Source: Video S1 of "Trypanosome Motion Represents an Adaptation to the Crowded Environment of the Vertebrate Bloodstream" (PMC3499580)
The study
The authors film bloodstream-form Trypanosoma brucei brucei (strain 427), a parasite with a single flagellum, in media, particle suspensions, blood and micropillar arrays, and analyse how it moves.

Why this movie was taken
Beads of different size and mass mimic different degrees of crowding and are used to estimate the force of the flagellum; blood cells are filmed for comparison. It is a composite. A: 4.5 µm Dynabeads at low density, unstirred, real time; arrows label one persistently swimming and one tumbling cell. B: Dynabeads, Nomarski optics, real time. C: trypanosomes beneath a dense Dynabead layer, real time; inset, 10 µm polystyrene beads in low-viscosity medium, 1000 fps, slowed 40x. D, left: fluorescently labelled trypanosomes (bright) in freshly drawn mouse blood; right: trypanosomes with red blood cells in a 40 µm microchannel, no flow, 490 fps. Arrows and words are printed on the movie. The meaning of the yellow-green tint in A-C is not stated. Panels run at different speeds, with no common clock; no scale bar is seen, but bead sizes and channel width are given.

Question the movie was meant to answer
How do moving trypanosomes and the beads or blood cells around them affect each other mechanically?

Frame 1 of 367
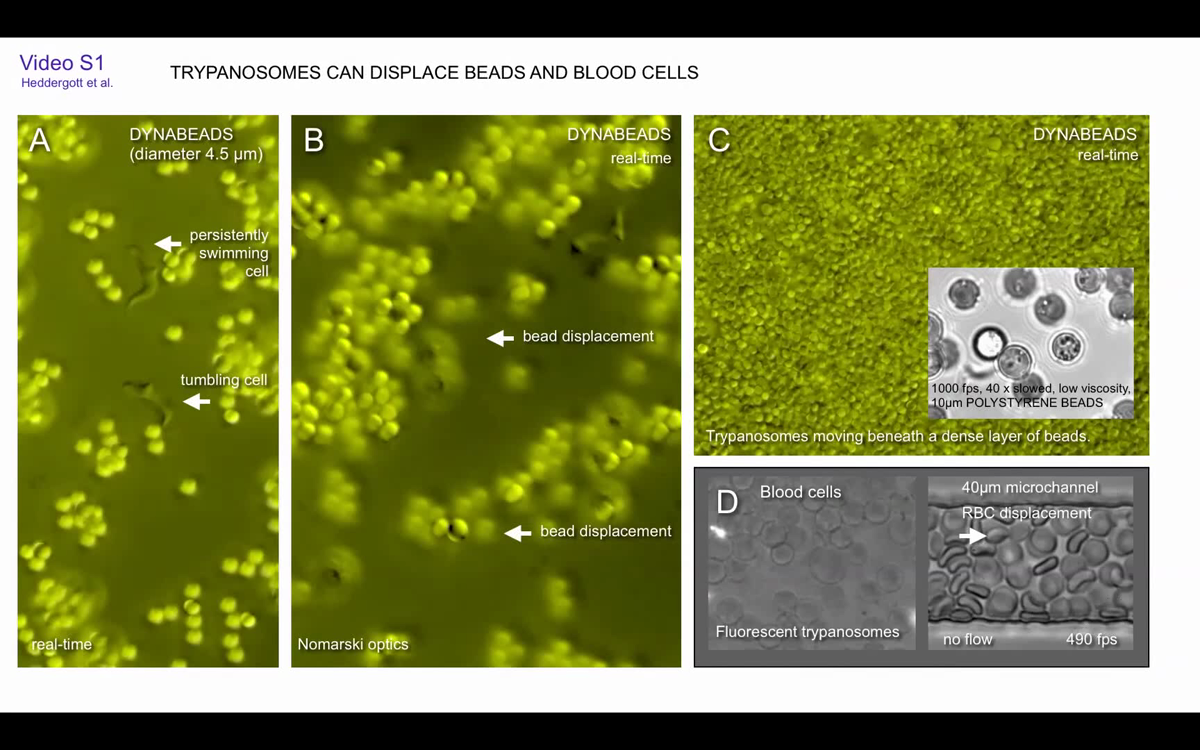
Bloodstream-form *Trypanosoma brucei* is a slender, flexible cell driven by one flagellum attached along most of its body. From other work, dynein-powered waves normally run from the flagellar tip toward the base, pulling the cell forward tip first. Because the flagellum is attached, each wave also bends and twists the body. At this scale viscosity dominates and inertia is negligible, so a cell advances only while it beats, and it pushes on neighbours through direct contact and the fluid it drags. The experiment asks how far those forces shift passive beads and deformable red cells, and whether such obstacles in turn steer or support swimming.

At the start, two wavy trypanosomes lie in open fluid between sparse bead clusters; the printed labels call one persistent and the other tumbling, which a still cannot confirm. The Nomarski field holds looser and denser clumps with a dark, thin form, probably a trypanosome, near one of them. The dense bead layer hides any parasites beneath it, so bead movement will have to report them. In mouse blood, labelled parasites shine at the field's edges among round red cells. In the microchannel, red cells crowd together face-on and edge-on, some curved; without flow, local movement there would point to parasites. No displacement can be judged yet.

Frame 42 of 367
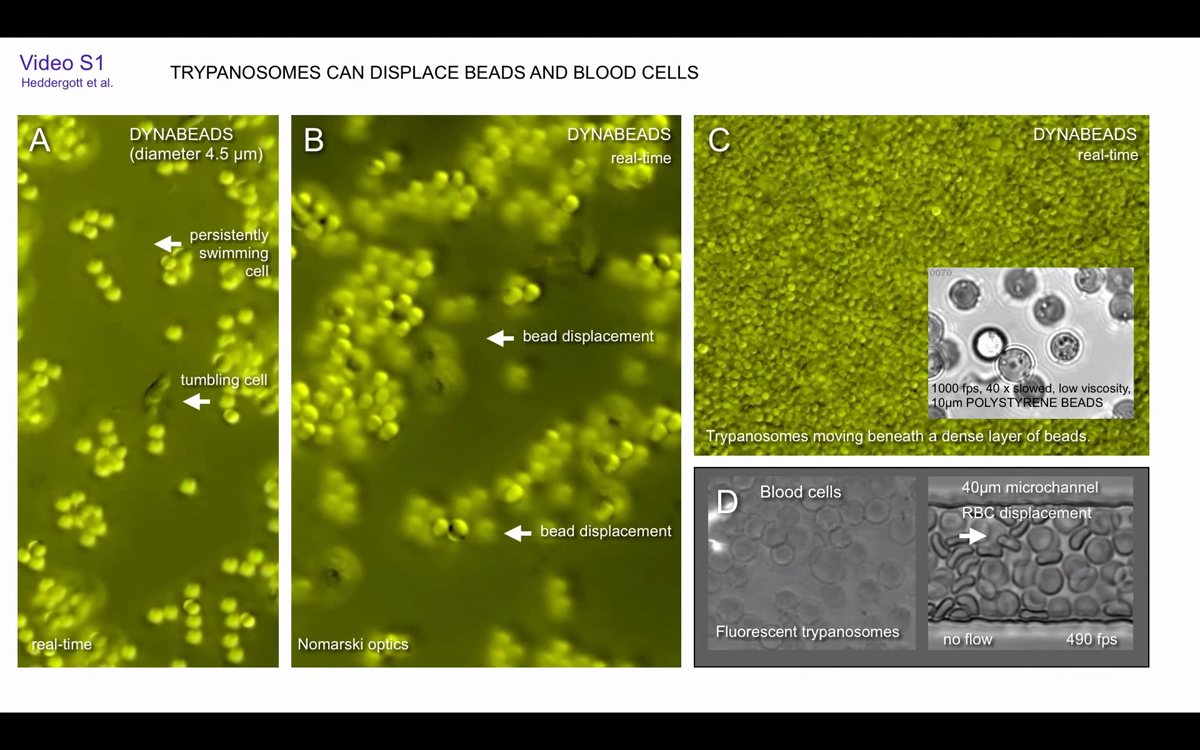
Flagellar beating bends, turns and tilts one trypanosome near the tumbling label without carrying it off, probably because waves do not run steadily along its flagellum. The opening picture lasts only five frames. At frame 6 the sparse-bead and microchannel scenes jump together, so the loss of the second cell near the swimming label is a cut, not swimming. The sparse bead clusters stay put.

In the Nomarski field, the trypanosome thrashes beside the upper clump, and the bead at the clump's end drops out of focus and stays that way. The parasite then nears a small cluster, which changes slightly. More distant beads hold still, which fits a local push by contact or dragged fluid.

Under the dense layer, beads churn in several separate patches while most of the layer stays fixed; about a fifth of the exposed layer is rearranged. Parasites moving beneath it, as the caption says, are the likely cause.

In mouse blood, a labelled parasite writhes in and out of view at the field's edge. After the jump, microchannel red cells only turn modestly, one near the arrow becoming edge-on. In the inset, a dark curved process below the bright bead is probably a parasite's body; the beads barely move.

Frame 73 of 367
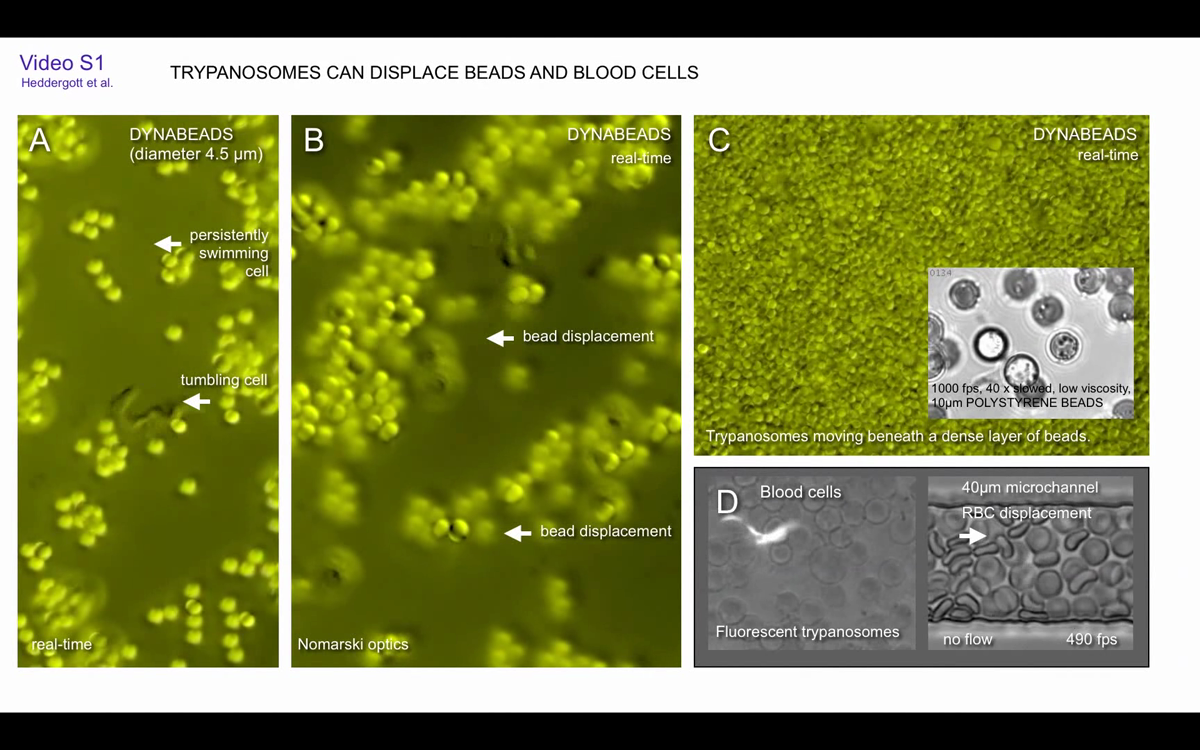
Sustained flagellar beating carries one trypanosome down the open lane, past the "persistently swimming" arrow, to the tumbling cell. Its posture beside that arrow matches the opening picture, so it is probably the swimmer shown there. The clusters it passes hold still, but once it reaches the tumbler, one of a pair of beads is thrown about two bead diameters (roughly 9 µm) toward the arrow while its partner stays. Both cells were thrashing there; the tumbler lay closest, so it is the likelier cause.

In the Nomarski field, the parasite keeps flexing beside the small cluster as the beads shift slightly.

In the inset, one 10 µm bead moves away from its bright neighbour by roughly a quarter of its diameter and changes focus, mostly within about 35 counts (35 ms if the counter marks milliseconds). A dark curved body lies along the lower side of both beads and a small tip shows beyond the bright one, so a parasite working beneath them is the likely driver.

In blood, the labelled trypanosome comes back into focus sharply bent and threads between red cells, which mostly hold position. Microchannel red cells rearrange locally. Beneath the dense layer, separate patches keep churning between quiet areas.

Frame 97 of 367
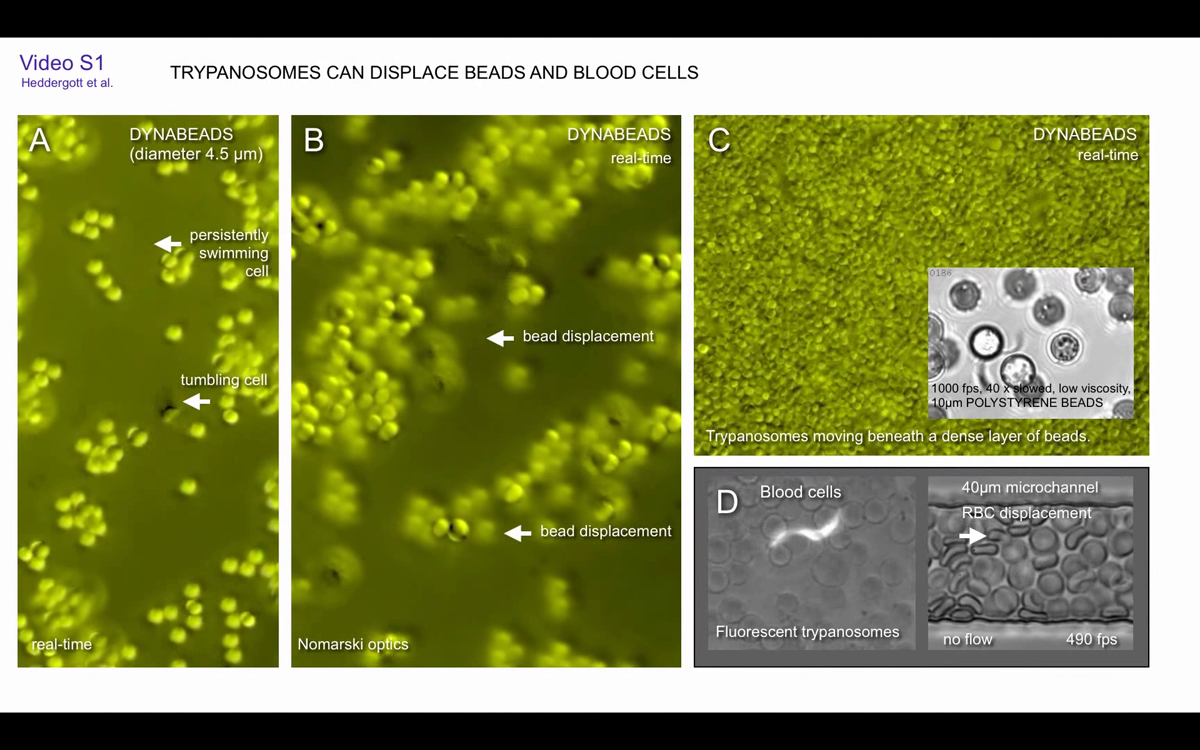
Flagellar waves let the parasites thread through gaps between obstacles, moving only what they touch or nearly touch. The swimmer among the sparse beads passes the tumbling cell, continues down the lane and is lost from view. The tumbler bends and shortens in projection, probably tilting in depth, but stays near its start. Both beads of the former pair now move apart beside it: the one thrown earlier drifts beyond the arrow, and its partner shifts by more than its own diameter to the adjacent cluster. These are two different beads, probably pushed by the beating bodies between and beside them.

In the inset, over about 52 ms if the counter marks milliseconds, thin curved outlines appear around the two bright beads. These are probably the body or flagellum of the parasite there, though the beads shift only slightly.

In blood, the labelled trypanosome goes from a bend through an arch to an S-shaped wave while advancing, and neighbouring red cells largely hold position. The Nomarski parasite stretches out without clearly moving its cluster. Microchannel red cells rearrange modestly. Beads of the dense layer keep rearranging in scattered patches while most hold still, as expected if each parasite stirs only the beads above it.

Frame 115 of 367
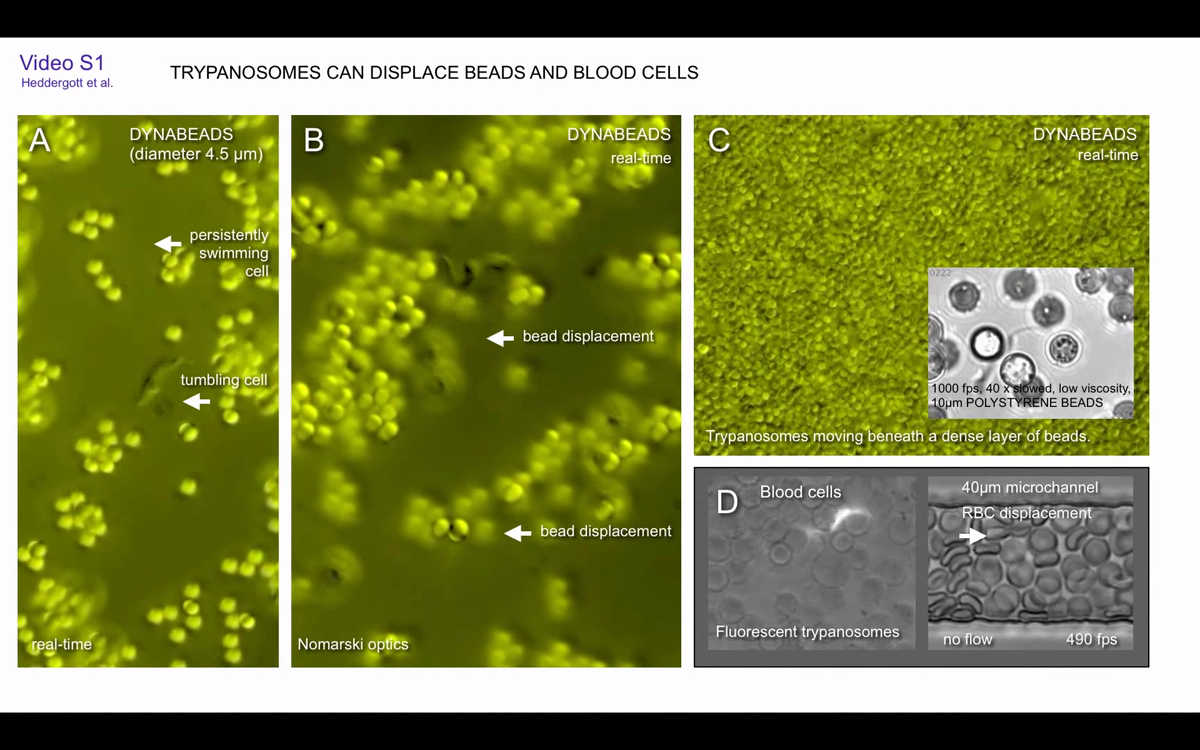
Flagellar waves carry the labelled blood parasite forward and, it appears, press a red cell out of its way. Its S-wave collapses into a shorter form, then a sharp hook, then an arch, and the bright part of the body advances by about one red-cell diameter. A red cell that lay in line with it reappears beneath the arch about half a diameter lower, while cells farther off hold position. The body hides the cell for part of this time, so its identity is probable rather than certain.

In the inset, a short dark segment appears beside the brightest bead, then a thin curved line extends from there, probably the body or flagellum sweeping past. If the counter marks milliseconds, this takes 36 ms, less than one beat at the roughly 18 Hz reported for T. brucei among red cells (PMC4752354). The 10 µm beads barely move.

The tumbler stretches out; the loose bead below its arrow shuffles away and back, and the other settles at the adjacent cluster's edge. The Nomarski parasite re-bends without clearly shifting its cluster. Microchannel red cells rearrange modestly, and the dense layer is again stirred in scattered patches.

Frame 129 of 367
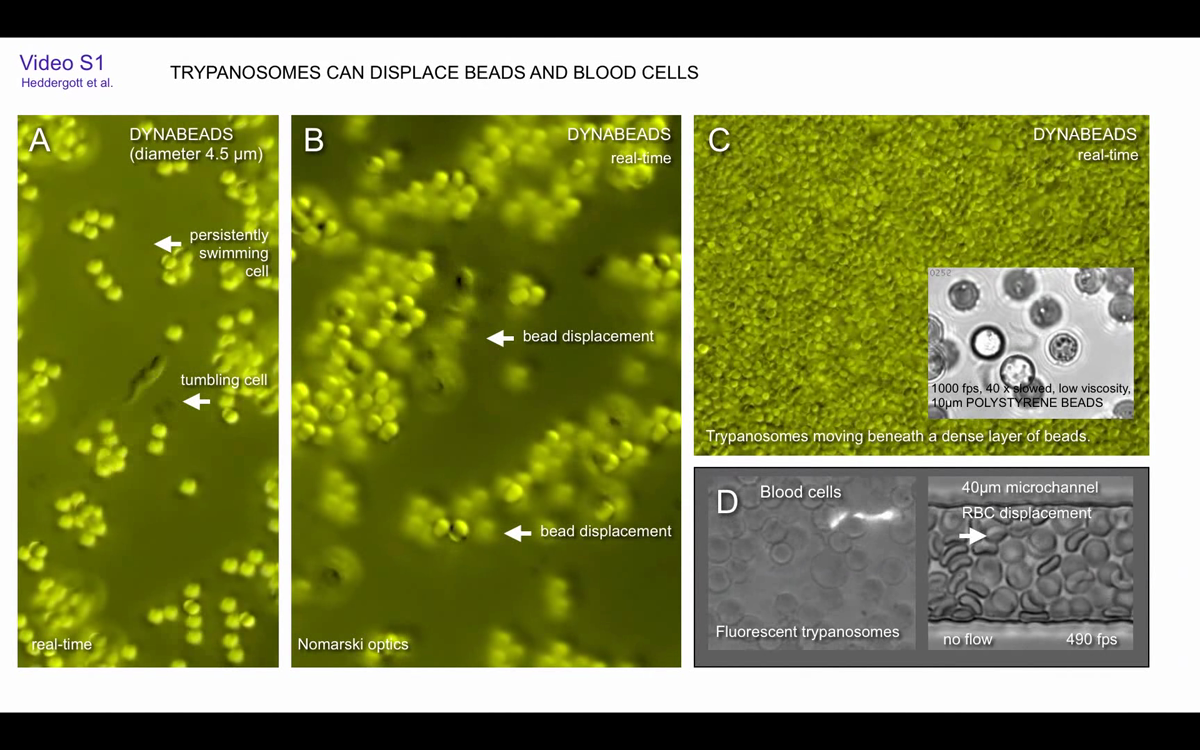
Flagellar beating drives the Nomarski trypanosome against the blurred beads at the upper arrow, and these beads yield. The parasite bends, lengthens, then looks compact, perhaps tilted end-on. Meanwhile the blurred row loosens and shifts toward the arrow. The sharp small cluster nearby stays put, so the push is local and probably reaches beads at the parasite's own depth.

The tumbling trypanosome shortens, hooks, straightens, forms an S, shortens again and stretches out, all close to its starting place. This probably reflects waves that fail to run steadily from the tip, combined with rolling and tilting. At the end, beads beside and well beyond this cell appear in new places all at once. That is a restart of the clip, since they return to their arrangement near its beginning.

In blood, the labelled parasite unfolds from its arch into an extended wave and advances between red cells, which largely hold position. Microchannel red cells shift and turn, some now edge-on, probably pushed by an unresolved parasite. Inset beads barely move over 30 counts. Dense-layer beads are rearranged in separate patches, with quiet areas between.

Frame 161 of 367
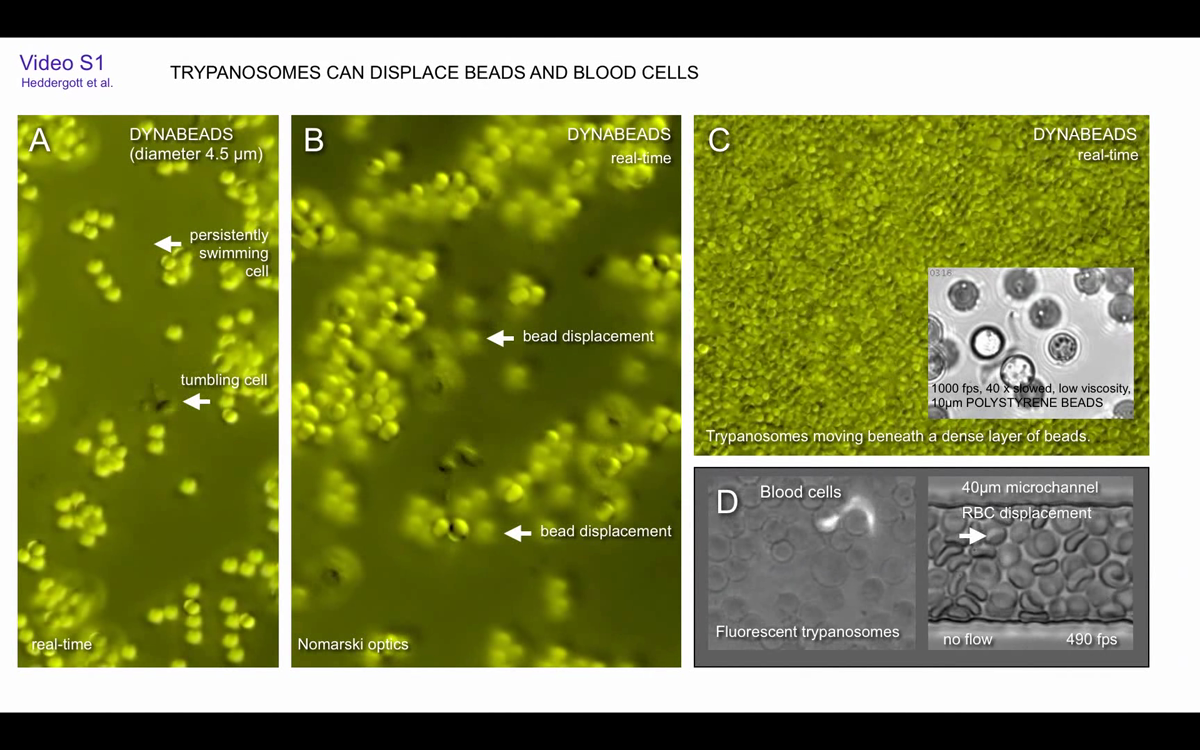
Sustained flagellar beating now carries the Nomarski trypanosome through the blurred beads at the upper arrow and on across open fluid. Those beads stay where they were pushed. The parasite stretches out below the arrow, bends into a curve and reaches the small cluster at the lower arrow, which has not clearly moved yet, so proximity alone has little effect.

In blood, the labelled parasite folds from an extended wave into a V, then a tight arch wrapped around one red cell. That cell rocks back and forth by a little under half its diameter inside the bend, while cells farther away hold position. The body grips and moves its nearest neighbour but makes no headway.

In the inset, a thin curved process, probably the parasite's flagellar end, swings from beside the bright bead to nearly upright, fades, then repeats the swing. Similar postures recur after about 45-55 counts; if these are milliseconds, that fits the roughly 18 Hz reported for T. brucei elsewhere (PMC4752354). The 10 µm beads barely respond.

The tumbler again fades, stretches and shortens near its arrow. Microchannel red cells reorient, including one near the arrow. Patches of the dense layer keep churning.

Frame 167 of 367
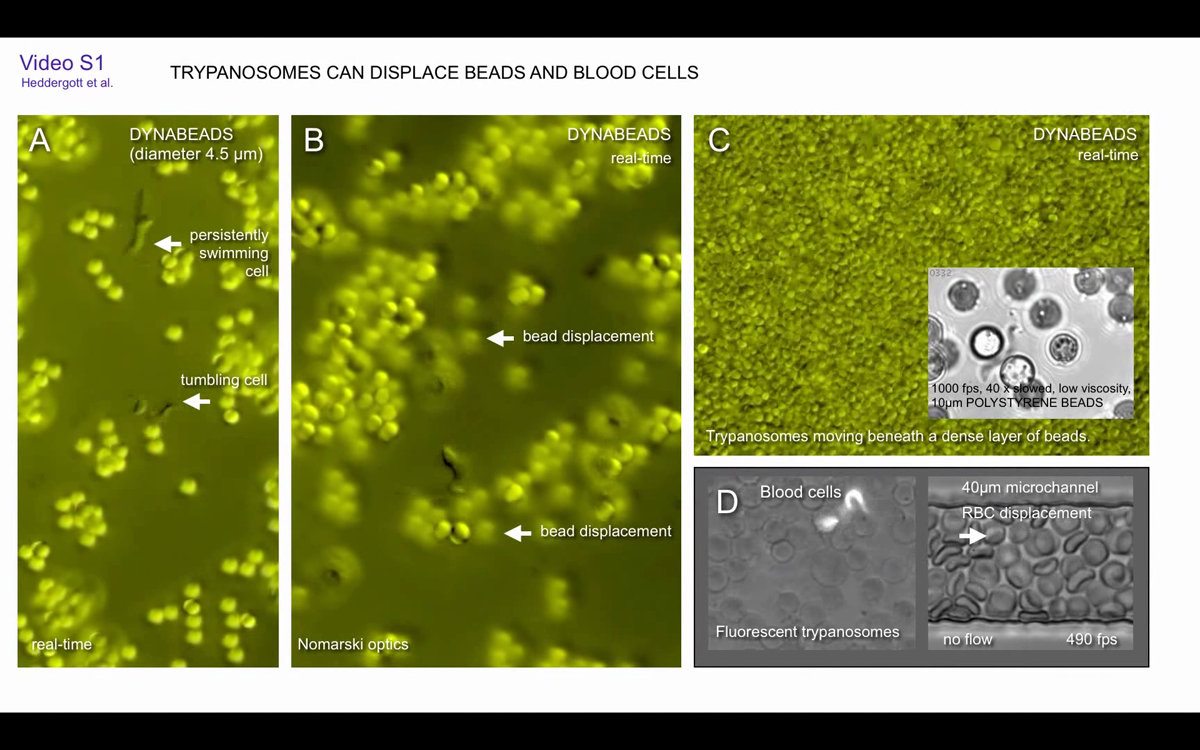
Flagellar bending in blood now pushes a red cell aside. The labelled parasite pulls its arch into a tight hook, and the red cell it had wrapped slides sideways by about a third of its diameter as the body withdraws from around it.

Sustained beating brings a trypanosome into the lane between the sparse beads, while the tumbler beats just as actively and goes nowhere. The swimmer first shows as a faint thread at the top of the lane, then sharpens into a wavy body beside the persistent-swimming arrow, passing clusters that do not move. It repeats frames 42-48 after the restart, so it is not a second example. The tumbler shortens, extends, forms an S and then appears as separate segments, probably because part of its body tilts out of focus.

The Nomarski parasite unfolds into an upright zigzag at the edge of the small cluster, whose beads still hold position. In the inset, the thin process bends from nearly upright into a hook within 16 counts (16 ms if milliseconds), a fraction of a beat, without shifting the beads.

The whole dense layer jumps at once at the last frame, a restart of that clip and no response of the parasites. Microchannel red cells show little new displacement.

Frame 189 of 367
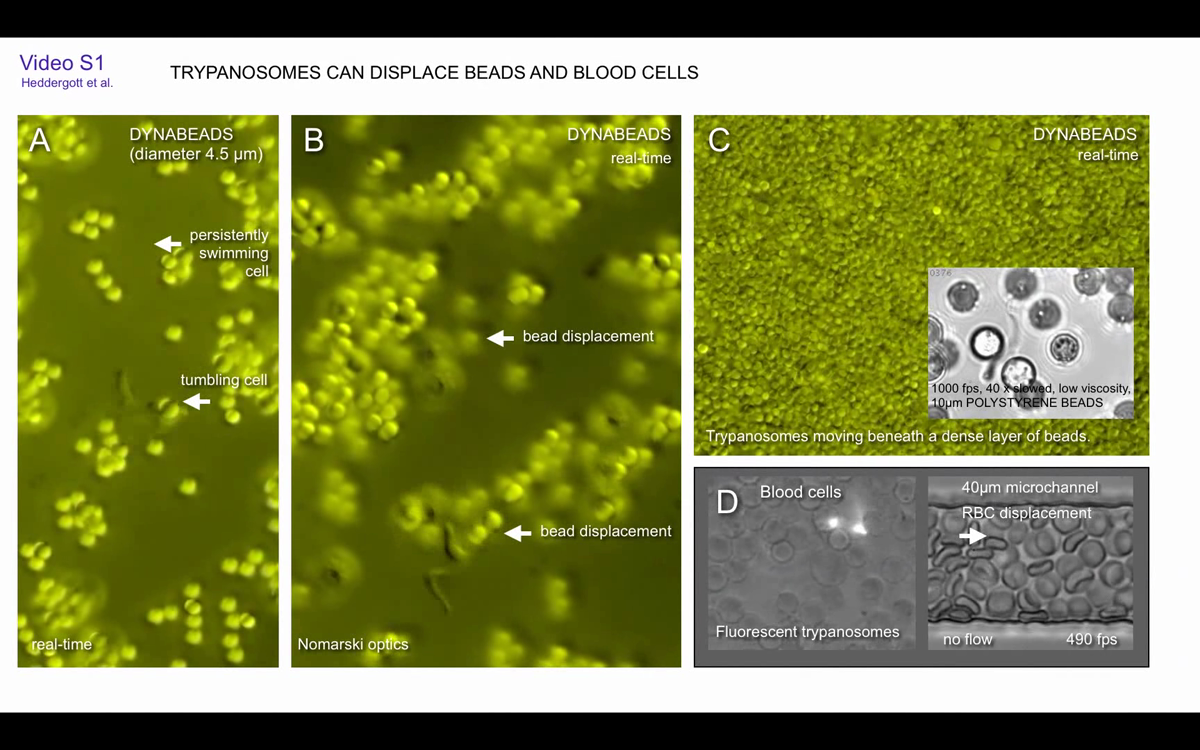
Flagellar beating drives the Nomarski trypanosome through or beneath the small bead cluster, and this time the beads yield. The parasite bends at the cluster's edge, disappears among the beads, then emerges on the far side and stretches into a wave. Meanwhile the beads separate, change focus and regroup into a short row along its exit path, while neighbouring clusters largely hold still. This supports a short-range push by contact or closely dragged fluid.

In blood, the labelled parasite rears up and folds into two bright spots beside the red cell it had wrapped. That cell moves on by nearly half its diameter, while its other neighbours hold position. It is one clear case of a parasite displacing a red cell.

Among the sparse beads, the swimmer travels down the lane to the tumbler without disturbing the clusters it passes. One of two beads beside the tumbler then leaves its partner and lies next to the cell, a replay of the leap near frames 64-70.

A red cell at the microchannel arrow now appears edge-on, probably turned by an unresolved parasite. The inset's dark process sweeps between beads that barely move. Separate patches of the dense layer are stirred again, now in the repeated clip.

